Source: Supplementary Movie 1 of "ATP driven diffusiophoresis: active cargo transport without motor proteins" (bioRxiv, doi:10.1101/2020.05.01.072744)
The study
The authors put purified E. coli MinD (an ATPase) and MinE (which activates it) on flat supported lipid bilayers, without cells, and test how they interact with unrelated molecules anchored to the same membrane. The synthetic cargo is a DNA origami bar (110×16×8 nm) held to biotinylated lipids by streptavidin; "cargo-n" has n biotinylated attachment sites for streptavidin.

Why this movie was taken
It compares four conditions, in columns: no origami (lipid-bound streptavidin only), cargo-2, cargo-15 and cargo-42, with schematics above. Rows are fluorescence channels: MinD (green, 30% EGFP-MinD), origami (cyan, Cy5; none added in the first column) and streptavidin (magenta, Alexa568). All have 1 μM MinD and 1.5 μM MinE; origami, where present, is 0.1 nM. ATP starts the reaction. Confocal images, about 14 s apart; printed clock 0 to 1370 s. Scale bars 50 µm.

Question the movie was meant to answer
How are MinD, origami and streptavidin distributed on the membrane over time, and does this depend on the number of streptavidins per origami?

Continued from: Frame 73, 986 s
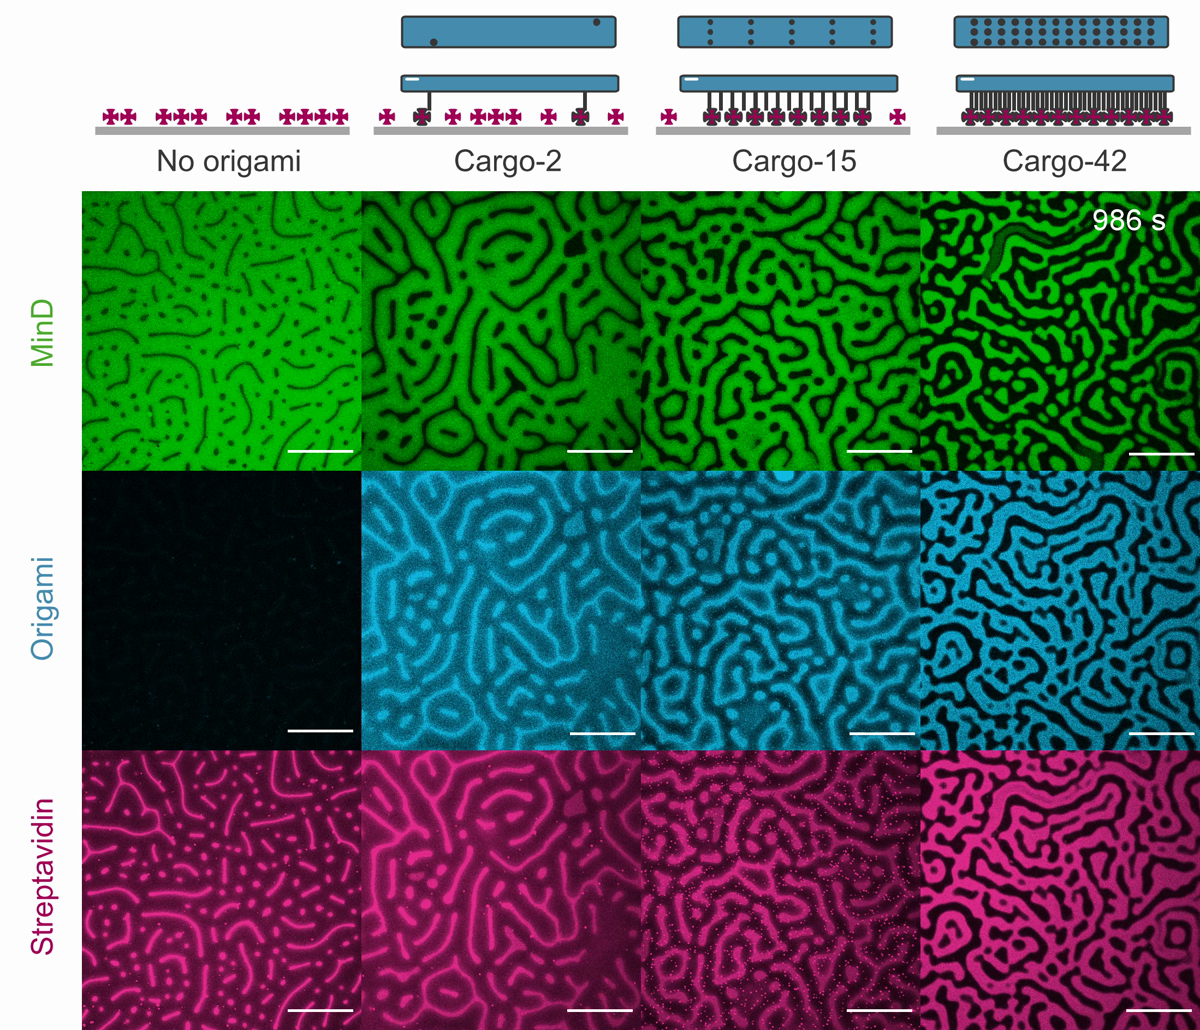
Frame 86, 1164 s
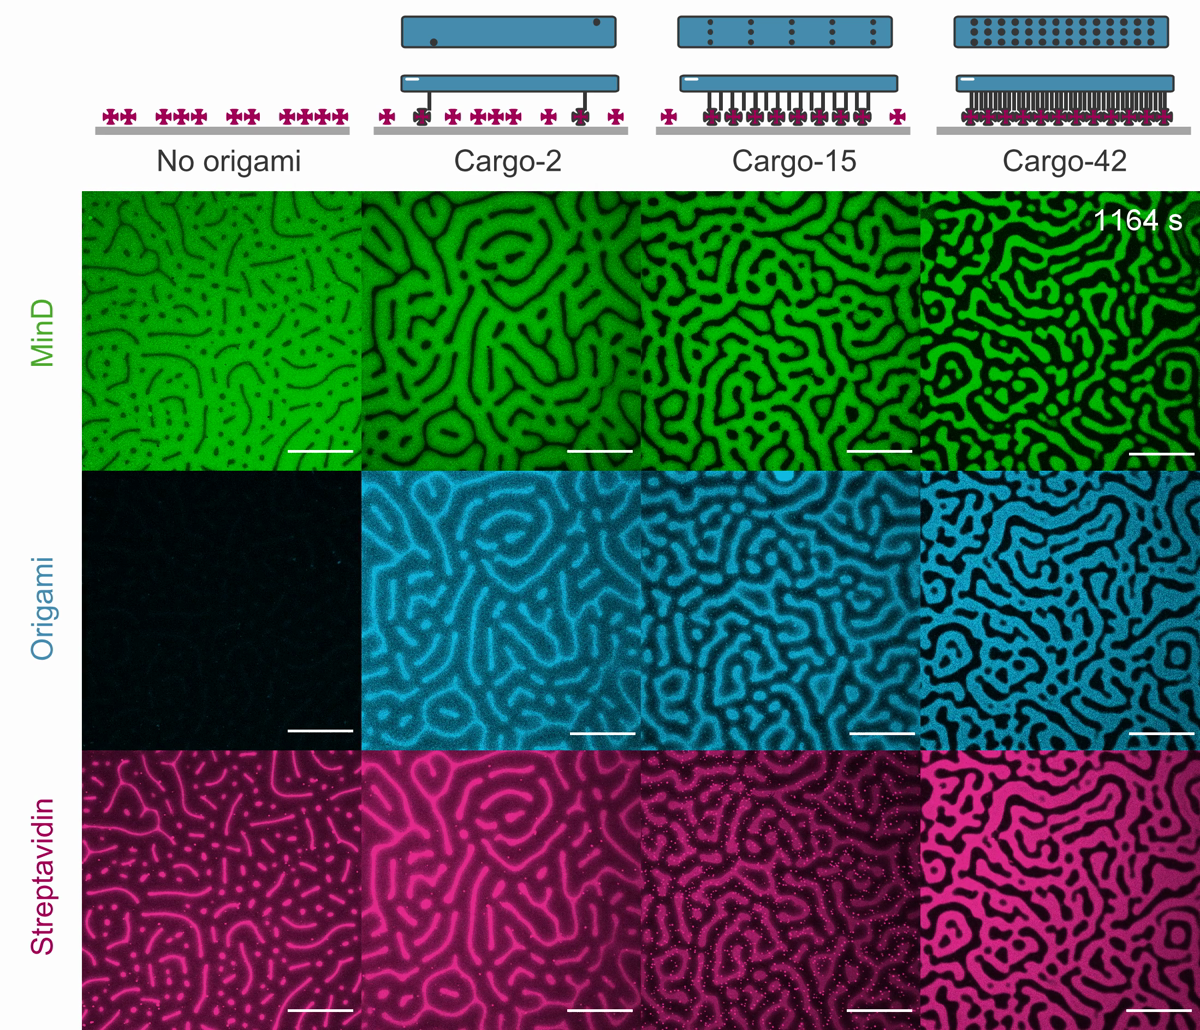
MinD and MinE complete the conversion to labyrinths, and the last broadly MinD-covered areas are subdivided. In cargo-2, MinD closes the remaining gap to little more than a spot by about 1082 s. The diffuse domain near the field edge opens one more gap from about 1041 s, then MinD narrows it, so by about 1109 s MinD-rich strips are separated by narrow, origami-rich bands. Cargo-15's remaining broad patches are divided by bands and spots by about 1041 s.

In cargo-42, the weak MinD wave in the widest cargo band ends without sorting it: MinD thins to a faint central strip, breaks into spots and has almost gone by about 1082 s, leaving the band still full of origami. Similar weak MinD passes along another cargo-rich band until about 1110 s, and new patches appear near the field edges. Low, transient MinD therefore enters cargo-rich membrane and leaves again with little effect; effective sorting probably needs denser MinD, steeper gradients or more time.

Elsewhere the bands hold their positions, and origami depletion still deepens with streptavidin number: about 57, 37 and 11% of the band level remain just inside MinD. Whole-panel streptavidin brightness fluctuates while cargo-15 MinD and origami stay smooth, so this is probably excitation or detection in that channel, not focus or binding. Without origami, the pattern is unchanged.

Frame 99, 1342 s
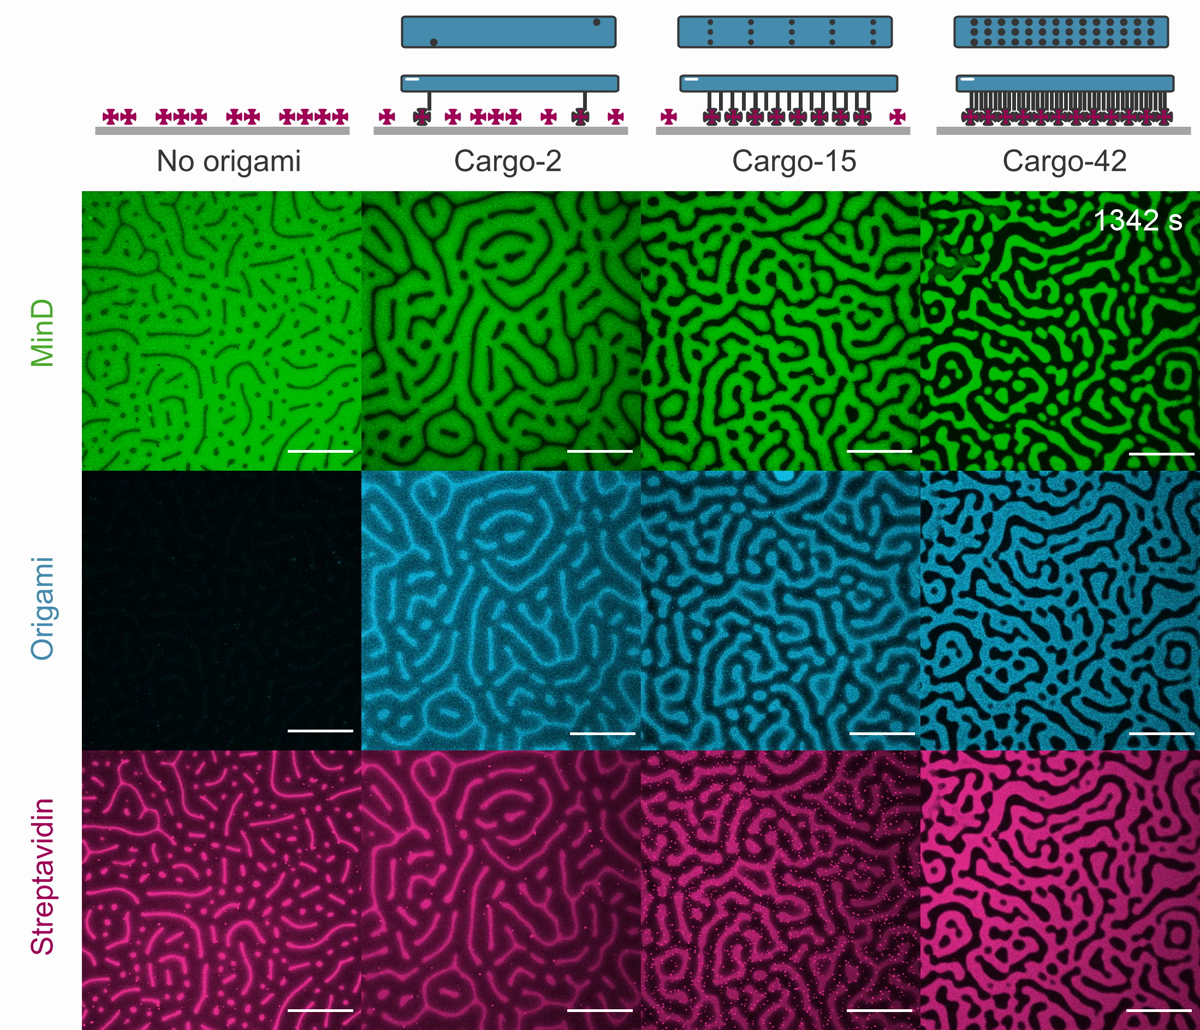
MinD and MinE now hold the membrane in a near-stationary state, and cargo stays sorted with it: the bands in every condition keep almost the same layout for about three minutes. Since cargo gradients relaxed earlier when MinD refilled its domains, this probably reflects a steady balance, with MinD turnover driving cargo out of MinD-rich zones and diffusion leading it back.

The exception is cargo-42, where weak MinD entering at one corner strengthens by about 1191–1205 s and spreads inward through the connected cargo-rich bands, reaching several patches by 1287 s while its first footholds fade. MinD there is about a third of its strip level, and origami stays within a few percent of neighbouring bands. This repeats the earlier travelling weak wave, so dense cargo does not exclude MinD and low, transient MinD barely moves cargo. It also shows that MinD is still cycling while the strips stand still.

Origami depletion still deepens with streptavidin number. That fits a push that adds up over streptavidins, as friction with MinD fluxes could, along with weaker diffusive mixing of larger cargo; the movie alone cannot rule out crowding.

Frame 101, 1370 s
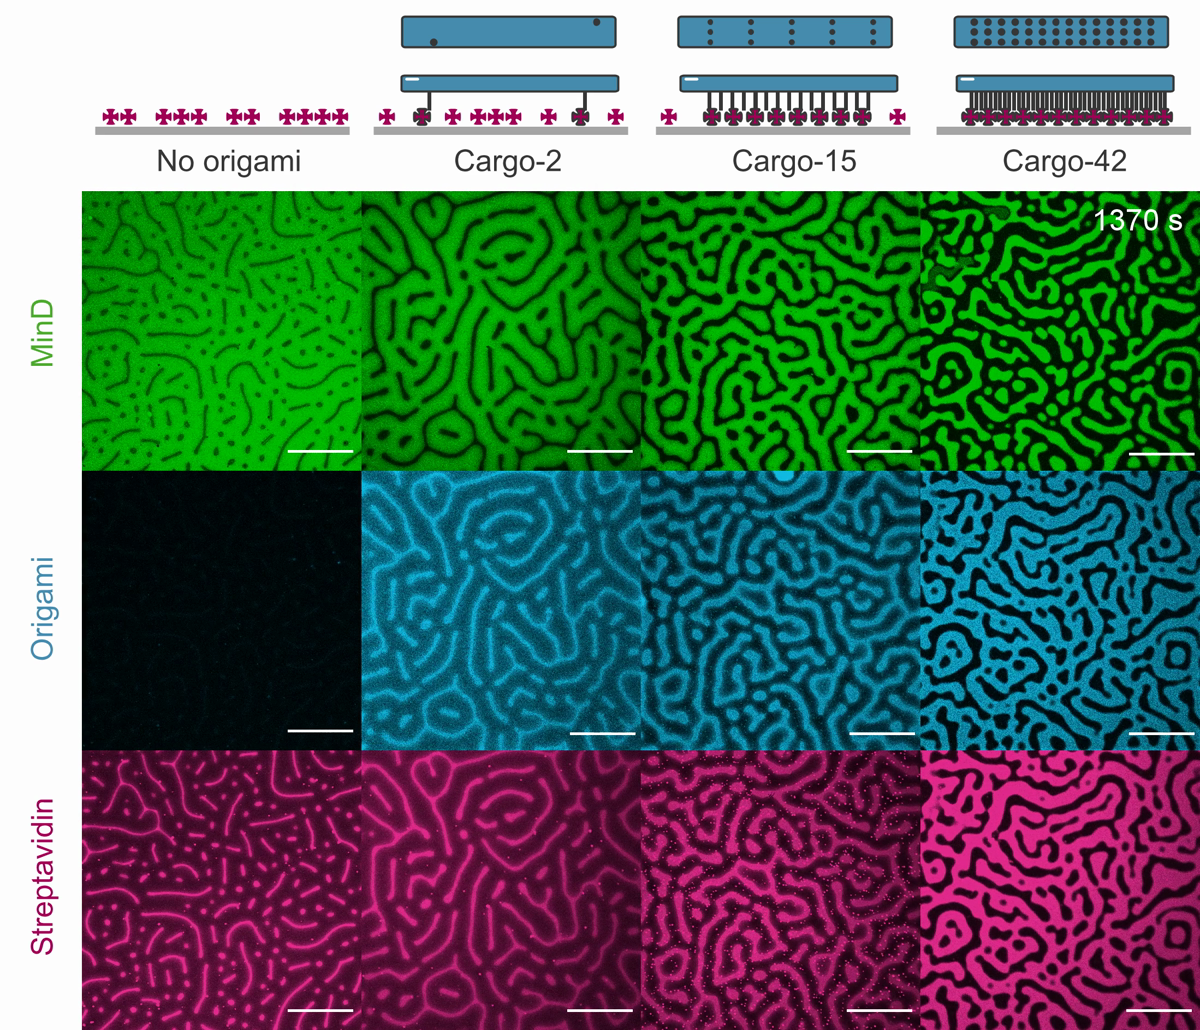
MinD and MinE hold all four patterns almost unchanged over these last 28 s, so cargo stays sorted at a near-steady state. The main local activity is in cargo-42, where the weak MinD patches near one corner keep shifting through the cargo-rich bands while origami beneath them stays high. MinD can therefore still bind among dense cargo, and low, brief coverage still does not clear it.

The final state answers the question. Origami and streptavidin gather where MinD is sparse, and origami left about 4 µm inside the MinD border falls from about 58% of the band level in cargo-2, through 35% in cargo-15, to 11% in cargo-42. Streptavidin alone is also sorted, so origami is not required. MinD-poor membrane takes a growing share of the field, from about a quarter without origami to nearly a third, then over a third, then more than half in cargo-42; the bands themselves widen only modestly, from about 4 to 6 µm. Cargo therefore probably feeds back on the MinD pattern, although differences between samples could contribute. Friction with MinD fluxes, adding up over streptavidins, remains plausible but is not demonstrated here.

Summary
MinD binds the bilayer with ATP and MinE makes it detach. This cycle is known from other work; the movie shows MinD moving membrane-anchored bystanders with no known affinity for it. At 0 s MinD is unpatterned and cargo is spread broadly. By 27 s MinD patches exclude streptavidin without origami, and by 178 s cargo is sorted in all conditions. Until about 630 s, cargo-2 and cargo-15 show broad domains that MinD fills and leaves; origami moves, partly relaxes and moves again, so displacement is reversible. Narrow MinD-poor bands then persist, and by 1164 s all three cargo conditions are labyrinths. Cargo-42 forms long-lived borders early (274 s) and is nearly uniform by 808 s. Without origami, streptavidin collects into thin lines and spots that hardly change after about 808 s. MinD signal climbs through the first half in every condition as borders steepen. From about 808 to 1370 s patterns are increasingly stationary, probably because continuing MinD turnover balances cargo diffusion; weak MinD waves still run through cargo-42's cargo-rich bands.

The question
Origami and streptavidin become enriched where MinD is sparse and depleted where it is dense, and they follow each other except for the immobile puncta in cargo-15. Lipid-bound streptavidin alone is sorted too, as in earlier work (PMC6158289). In the final labyrinths, origami just inside MinD falls to about 58% of the band level in cargo-2, 35% in cargo-15 and 11% in cargo-42. The movie answers the distribution question clearly. It supports the dependence on number best at 1164 and 1370 s, when patterns are comparable and stable; at 301–328 s cargo-2 and cargo-15 rims are nearly equal. It shows one field per condition, without calibrated intensities. The study's Supplementary Movie 3, with both cargoes on one membrane, helps: by its end cargo-42 fills the MinD-poor bands while cargo-2 is left mostly along their edges and under MinD. Neither movie separates friction with MinD fluxes from crowding.

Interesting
First, MinD can coexist with dense origami in cargo-42. In the large island at 274 s it reaches about 70% of strip level with little origami loss. From about 822 s, weak waves at a third of strip level pass along cargo-rich bands, one at about 0.6 µm/s, without clearing them. Sorting may need steep MinD borders, or more time than these episodes give. I am moderately sure; measuring cargo flux against MinD density and gradient while titrating MinD and MinE would test this.

Second, MinD-poor membrane grows from about a quarter of the field without origami to more than half in cargo-42 (1370 s), while bands widen only from about 4 to 6 µm. Dense cargo may hinder MinD binding and so reshape its pattern. I am only fairly sure, since samples could differ; replicates titrating origami at fixed MinD and MinE would tell.

Third, cargo-2 and cargo-15 pass from whole-domain turnover to labyrinths over about 20 minutes. Slow cargo sorting could stabilise MinD borders, or the Min system could settle by itself as bound MinD builds up; the pattern without origami also settles. I am sure of the transition, not its cause. Matched membranes with no, mobile or immobilised cargo could separate these; FRAP of MinD would test whether turnover continues within the stationary strips.

